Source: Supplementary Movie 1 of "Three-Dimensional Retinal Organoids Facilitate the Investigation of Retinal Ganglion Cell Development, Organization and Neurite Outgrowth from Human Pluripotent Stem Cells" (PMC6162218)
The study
The authors grow retinal organoids from human pluripotent stem cells, plate retinal ganglion cells (RGCs) from them, and test how substrates and soluble factors affect the neurites. They also examine growth cones, the structures at the leading tips of neurites, which can bear lamellipodia and filopodia.

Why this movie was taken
It is part of the description of live RGC growth cones. From the text and file order it appears to be the control recording, in growth medium before Netrin-1 was added; the caption itself gives only the movie number. Single panel, label-free differential interference contrast (DIC), so there is no fluorescent marker. Cells are in a glass-bottom dish, filmed with a 60x objective plus 1.5x magnification. The methods give one image every 10 s for 20 min, which fits the 120 frames. No clock or scale bar is visible in the frames seen; the exact cell line is not stated for this movie.

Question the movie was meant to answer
How, if at all, do the shape and position of an RGC growth cone and its protrusions change over time in control medium?

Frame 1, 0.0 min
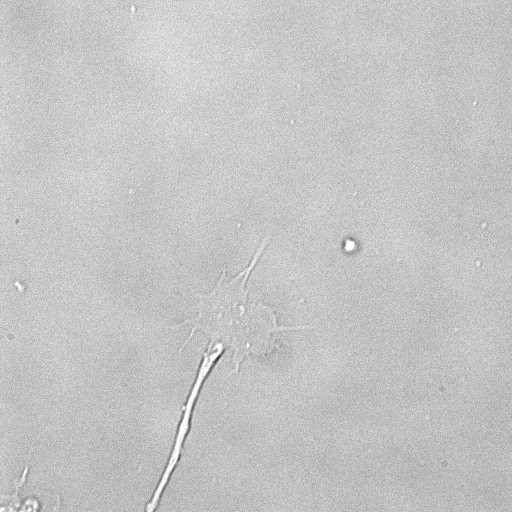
A human retinal ganglion cell, made from pluripotent stem cells, has grown a neurite that ends in a fully spread growth cone, the motile tip that steers it. The thick, refractile shaft stops abruptly where the neurite flattens onto the substrate; in other neurons, bundled microtubules splay apart at this neck. Ahead of it lies a thin lamella with a few granules clustered near its middle, probably vesicles or other organelles delivered along microtubules into the central domain. Slender filopodia radiate from the margin on nearly all sides, including backward beside the neck. The longest, forked at its base, points roughly along the shaft's axis, and another reaches out sideways.

In growth cones generally, actin assembles at the edge while myosin II pulls the network rearward; adhesion to the substrate resists that flow, so assembly can push the membrane outward and microtubules can follow. Filopodia sample the surface and soluble cues. With no Netrin-1 yet added, apparently, the recording asks what this machinery does unprompted: whether the cone advances, turns, pauses or merely remodels its edge.

The broad, many-spiked shape suggests a well-adhered, exploring cone, with only a mild forward bias. One frame cannot show whether any filopodium is growing or retracting.

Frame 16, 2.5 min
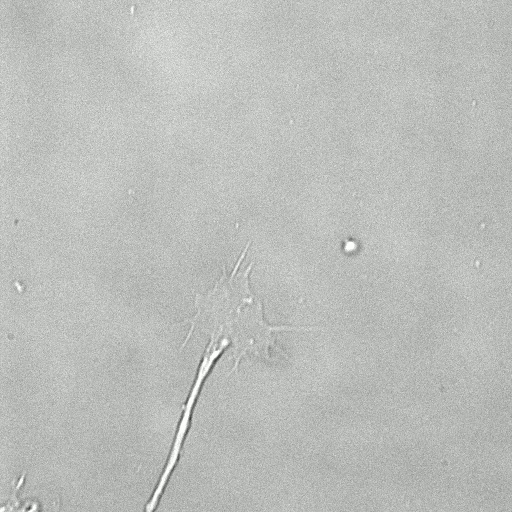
The growth cone is remodelling its edge in place rather than striding forward: the neck creeps ahead only slightly, and the leading filopodia gain no ground. The forked front filopodium becomes a single spike within about 20–30 s, perhaps by the two actin bundles zippering together. It then swings about 45° to the opposite side by 1.5 min, is briefly rooted by two legs, and swings back by 2.5 min, ending shorter. The continuous sweep probably reflects pivoting of a poorly attached filopodium as the actin at its root shifts, although a neighbour joining its base could contribute.

A refractile swelling appears at this root from about 1.3 min and is gone by about 2.2 min, as the filopodium turns back. It builds up in place rather than arriving from the centre, so gathered membrane is likelier than a transported organelle.

The side filopodium behaves differently. Its tip reaches out early, then its direction stays almost fixed while the lamella withdraws around its base, exposing more shaft. Between these two filopodia, the once-convex margin becomes concave, as membrane does when tension pulls it taut between held points. Probably the side filopodium is better anchored, while local rearward flow outpaces actin assembly in the lamella beside it.

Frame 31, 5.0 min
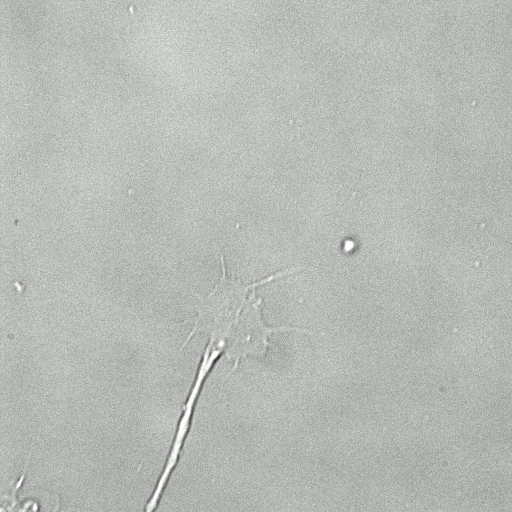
The growth cone keeps exploring without advancing; its neck even settles back slightly. The front filopodium sweeps toward the side filopodium, turning roughly 45° between 2.5 and 4.7 min, then swings slightly back by 5.0 min. Its base shifts along the margin in the same direction, and it ends longer. The sweep comes in steps: a turn at about 3.2 to 3.4 min, slow drift until 4.2 min, then about 20° within 20 s. Lateral actin flow probably carries the root sideways while assembly extends the bundle, but the sudden last step suggests that a hold on the tip or root also gave way. A shorter neighbour converges with it from about 3.4 min and is no longer distinct by 3.9 min, suggesting that the two bundles merged, though the neighbour could have retracted.

Just before that step, the corner of lamella between the front and side filopodia gathers into a strongly refractile swelling, which peaks at 4.0 min and is largely gone by 4.2 min. So short a life fits a membrane fold or ruffle drawn in as the edge retracts.

A thin filopodium on the opposite side of the front persists and becomes clearer, so the cone now probes two diverging directions. The side filopodium largely holds its direction, though its outer part slackens into a slight curve. Inside the lamella, a linear ridge comes to run toward the front filopodium's root; it may be an actin rib, a membrane fold or invading microtubules, which DIC cannot distinguish.

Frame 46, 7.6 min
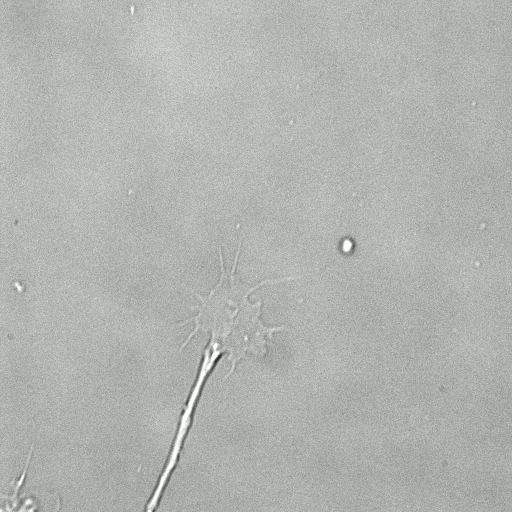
The growth cone redistributes its probing toward the front while the neck stays put. A filopodium beside the existing front spike grows steadily from a short stub at about 5.4 min into a slender protrusion that outreaches its neighbour. Sustained actin assembly at its tip, faster than rearward flow, would produce this.

The side filopodium holds its reach until about 6 min, then shortens markedly and ends with a small fork. Its earlier anchorage was therefore temporary: tip adhesion or assembly probably failed, letting rearward flow draw it in.

On the opposite flank, the slender backward filopodium beside the neck keeps its tip and direction while a refractile swelling travels inward along it, reaching the cone's margin between about 6.0 and 6.9 min. Rearward actin flow or membrane flow probably carries it, so this filopodium is still exchanging material with the cone.

The swinging front filopodium first leans back toward the shaft's axis, staying straight, then bends into an arc between 6.9 and 7.1 min. A straight bundle that curves this quickly has probably buckled or been bent, perhaps as its root moved rearward while the distal part stuck; filopodia elsewhere also buckle as their actin shaft twists (PMC8960877). DIC cannot show the forces. By 7.6 min the internal ridge is less straight and bent structures lie near the front, so the interior may be reorganizing too.

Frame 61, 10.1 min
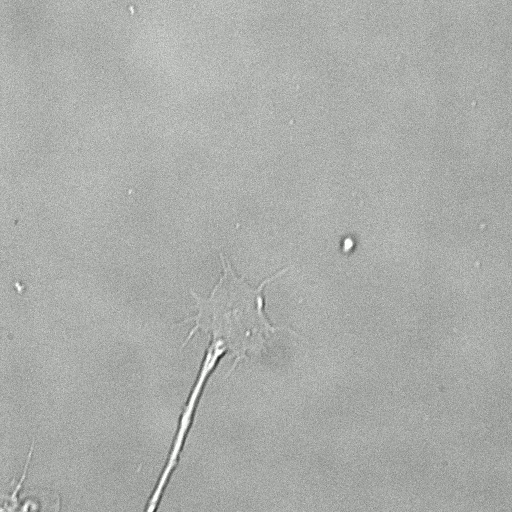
The growth cone pulls its front probing back toward the body and draws one flank taut, again without clear advance. The two front filopodia close from a V into a nearly parallel pair, mainly because the newer one swings toward its neighbour, and both end shorter. Their roots are probably drawn together by lateral actin flow while tip assembly falls behind rearward flow; they have not clearly merged.

The arced filopodium shortens and largely straightens while the notch beside its root fills with lamella, which probably spread along its base. Its bend was therefore temporary. The side filopodium, by contrast, regains reach from about 9 min by sending out a thin thread that slants back toward the neck, so assembly at its tip has probably resumed.

The largest change comes late. Between 9.4 and 9.7 min, the scalloped margin between this pair of flank filopodia smooths and thickens, and by 10.1 min it has drawn inward into a taut, concave rim with a highly refractile swelling. The edge has probably lifted and folded into a ruffle, or contracted around an actin bundle. The swelling could be gathered membrane or a vesicle; DIC cannot tell these apart, but its resemblance to the short-lived flank swelling at 4.0 min favours membrane.

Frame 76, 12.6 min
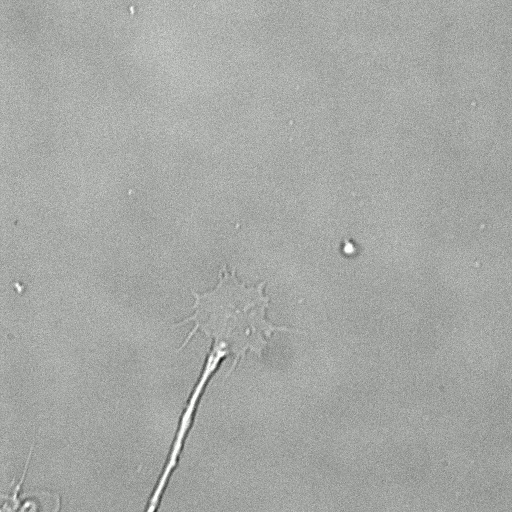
The growth cone relaxes its taut flank and becomes rounder, with shorter front protrusions and no clear neck advance, though the distal shaft begins to shift sideways toward the side filopodium. The refractile swelling fades within about 40–50 s, leaving a thin concave rim. Its brief life fits a membrane fold settling back better than a lasting organelle, although a vesicle could have moved or fused.

The formerly arced filopodium then becomes thicker and more refractile as it shortens, shrinking to a stub between about 10.9 and 12.1 min. Its tip probably lost adhesion, so rearward flow drew in the bundle while slack membrane gathered around it. As this filopodium disappears, the concave margin straightens and sprouts short spikes, supporting the earlier idea that tension between two held points kept it taut.

On the opposite flank, the filopodium nearest the front extends by 10.6 min, then curls into a hook and is drawn back to a knob between 10.9 and 11.4 min, as a bundle does when its tip loses hold. The two slender filopodia closer to the neck persist.

The side filopodium's thick base advances along its own thin outer thread until about 11.8 min, then thins. The thread was already there, so membrane or lamella probably flowed out along it, rather than the tip regrowing. The front pair becomes a single spike by about 10.4 min, then a cluster of short stubs: probing continues, but without a favoured forward direction.

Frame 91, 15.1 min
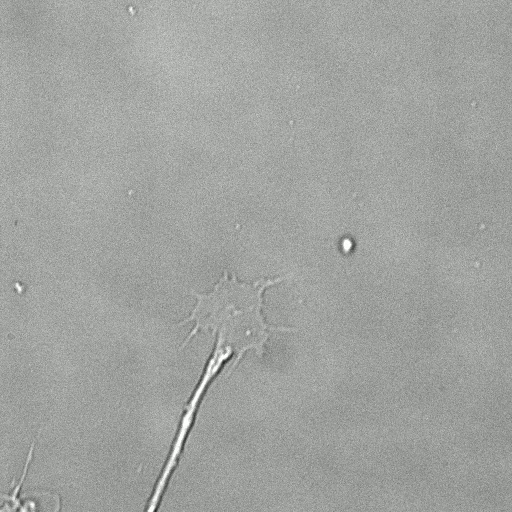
The growth cone rebuilds a major protrusion on the flank where the arced filopodium had collapsed, again without neck advance. A short spike at that corner lengthens from about 13.1 min; it looks doubled at 14.3 min, curves into a single, thicker protrusion by 14.8 min, then swings toward the side filopodium by 15.1 min. Tip assembly is probably outrunning rearward flow again, and a second bundle may have joined it; the swing resembles the earlier pivoting of a weakly attached filopodium.

As it grows, the short spikes between it and the side filopodium disappear, and the margin becomes smooth and concave. Because this returns with a new protrusion, it strengthens the idea that edge tension between two held points shapes the rim. The side filopodium persists, now slender, so it is probably anchored well enough to serve as one such point.

The front stubs stay short. Lamella beside the neck on the opposite flank withdraws slightly, and the neck's end tilts away from that side, perhaps as local contraction consolidates it into shaft.

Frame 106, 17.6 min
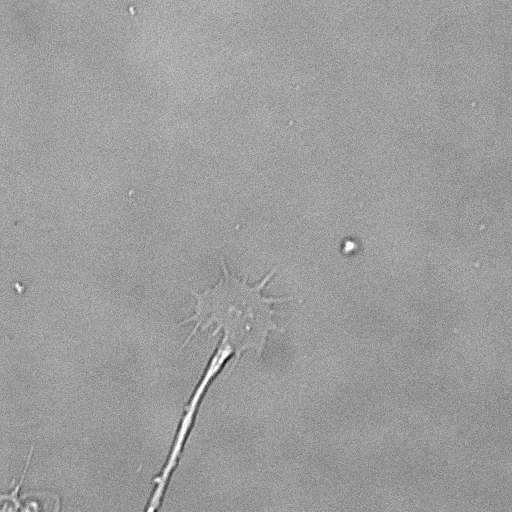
The growth cone spreads its probing around the margin again, still without clear neck advance. The curved flank protrusion swings further toward the side filopodium and straightens until about 16.0 min. Its root then slides the same way while its tip stays near a small particle on the substrate. The tip may have gained a hold there while lateral actin flow moves the root, unlike the earlier freely swinging tips.

Short spikes sprout from the corner the root leaves. By 17.1 min two form a nearly parallel pair, and by 17.6 min one longer protrusion stands there; the bundles may have merged. A front stub also lengthens after about 16.8 min, so tip assembly outpaces rearward flow at separate sites.

Between the flank and side filopodia, the concave rim fills with lamella and new spikes, while the side filopodium shortens. Tension may have eased as that filopodium lost hold, but renewed local actin assembly could also push the rim outward, so held points alone do not set its shape.

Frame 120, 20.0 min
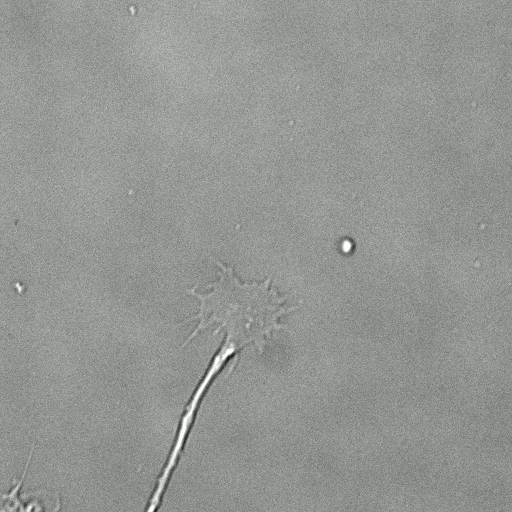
The growth cone ends the recording still remodelling in place: its neck barely moves, while its longest flank protrusions give way to a ruffled, short-spiked edge. The corner protrusion first swings toward the particle-side flank and lengthens until about 18.7 min. Within the next 10 s it flips about 50° upright, and by 19.0 min it has collapsed to a refractile knob. So abrupt a change suggests sudden release of a tip that had been held under load, letting rearward flow draw the bundle in, though the tip's adhesion is not visible. Refractile spots that then gather inside this corner could be membrane folds or vesicles.

The protrusion at the substrate particle stays connected to it until about 19.3 min. Its root meanwhile slides along the margin toward the side filopodium, and lamella fills outward around its base. A tip that stays put for more than a minute while its root moves probably has a real hold there, with lateral flow carrying the root. After 19.5 min the spike draws slightly away from the particle, so that hold was also temporary. The front filopodium leans to the opposite side and shortens by 20.0 min, while slender filopodia beside the neck persist.

Over 20 minutes, this cone continually changes its protrusions without clear net advance or a sustained turn. The edge is active, but growth appears paused, perhaps because adhesion or microtubule entry did not consolidate any one direction.

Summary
A human retinal ganglion cell's growth cone explores its surroundings by building and withdrawing protrusions. In growth cones generally, actin assembly pushes the edge outward, membrane tension and myosin drive rearward flow, and adhesion decides which wins (PMC6225807); DIC shows only the outcome. The cone begins broad and spiky (0 min). Its front filopodium swings about 45° one way and back by 2.5 min, then about 45° toward the side filopodium by 4.7 min, while the side filopodium roughly holds its direction and shortens after 6 min. The front filopodium bends near 7 min, then straightens. At 9.7–10.1 min the flank becomes a taut, concave rim with a refractile swelling, which fades within 50 s; similar brief swellings appear at the edge near 1.7 and 4.0 min, so they are probably membrane folds. The filopodium there shrinks to a stub by 12.1 min, and a new protrusion grows from the same corner between 13.1 and 15.1 min. It settles on a substrate particle, which it holds until about 19.3 min while its root slides. By 20 min the long flank protrusions have given way to short spikes around a still-spread lamella. The neck ends shifted sideways, but the cone gains no clear ground: probably a pause with an active edge.

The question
The movie answers the question clearly for this one cone. In apparent control medium, its protrusions lengthen, shorten, swing, bend and are replaced within minutes, while the cone stays in place. The 0, 5.0, 10.1, 15.1 and 20.0 min frames show this: front and flank filopodia differ each time, yet the lamella occupies nearly the same ground. Its outline shifts from convex to scalloped, taut and spiky. The distal shaft moves sideways by about a tenth of the cone's width between 10.1 and 20.0 min, without a matching displacement of the cone. The answer is only partial for RGCs in general, because one cone over 20 min cannot show typical behaviour. Nor is this cone the direct baseline for Netrin-1: Supplementary Movie 2 shows a different cone with its own before-treatment recording, which also ruffles vigorously without obvious advance.

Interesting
Two slender filopodia beside the neck, on the flank opposite the side filopodium, persist from 0 to 20 min while others turn over; the one nearer the neck keeps almost the same position and direction. It may be strongly adhered, or a retraction fibre. A swelling that travels inward along it at about 6–7 min shows that it still exchanges material with the cone. Its persistence is clear; the cause is a guess. Imaging labelled actin with paxillin or talin, or freeing its tip by laser, would test this.

One corner of the cone repeatedly carries protrusions. The one there from 5.0 to 10.1 min is the front filopodium, which slid in from the front; after it collapsed, new protrusions formed at the corner itself from 13.1 and again from about 16.5 min. Locally retained actin regulators could make it a hot spot, or the substrate could favour it. I am moderately sure of the recurrence, less of the cause. Mapping initiation sites across many cones, with labelled Ena/VASP or formins and on uniform substrates, would separate these.

The distal shaft bends as the neck shifts sideways between 10.1 and 20.0 min, while the lamella stays put. This could be an early turn or one-sided contraction. The bend is visible; its meaning is uncertain. Longer recording, labelled microtubules and mild myosin II inhibition would help decide.

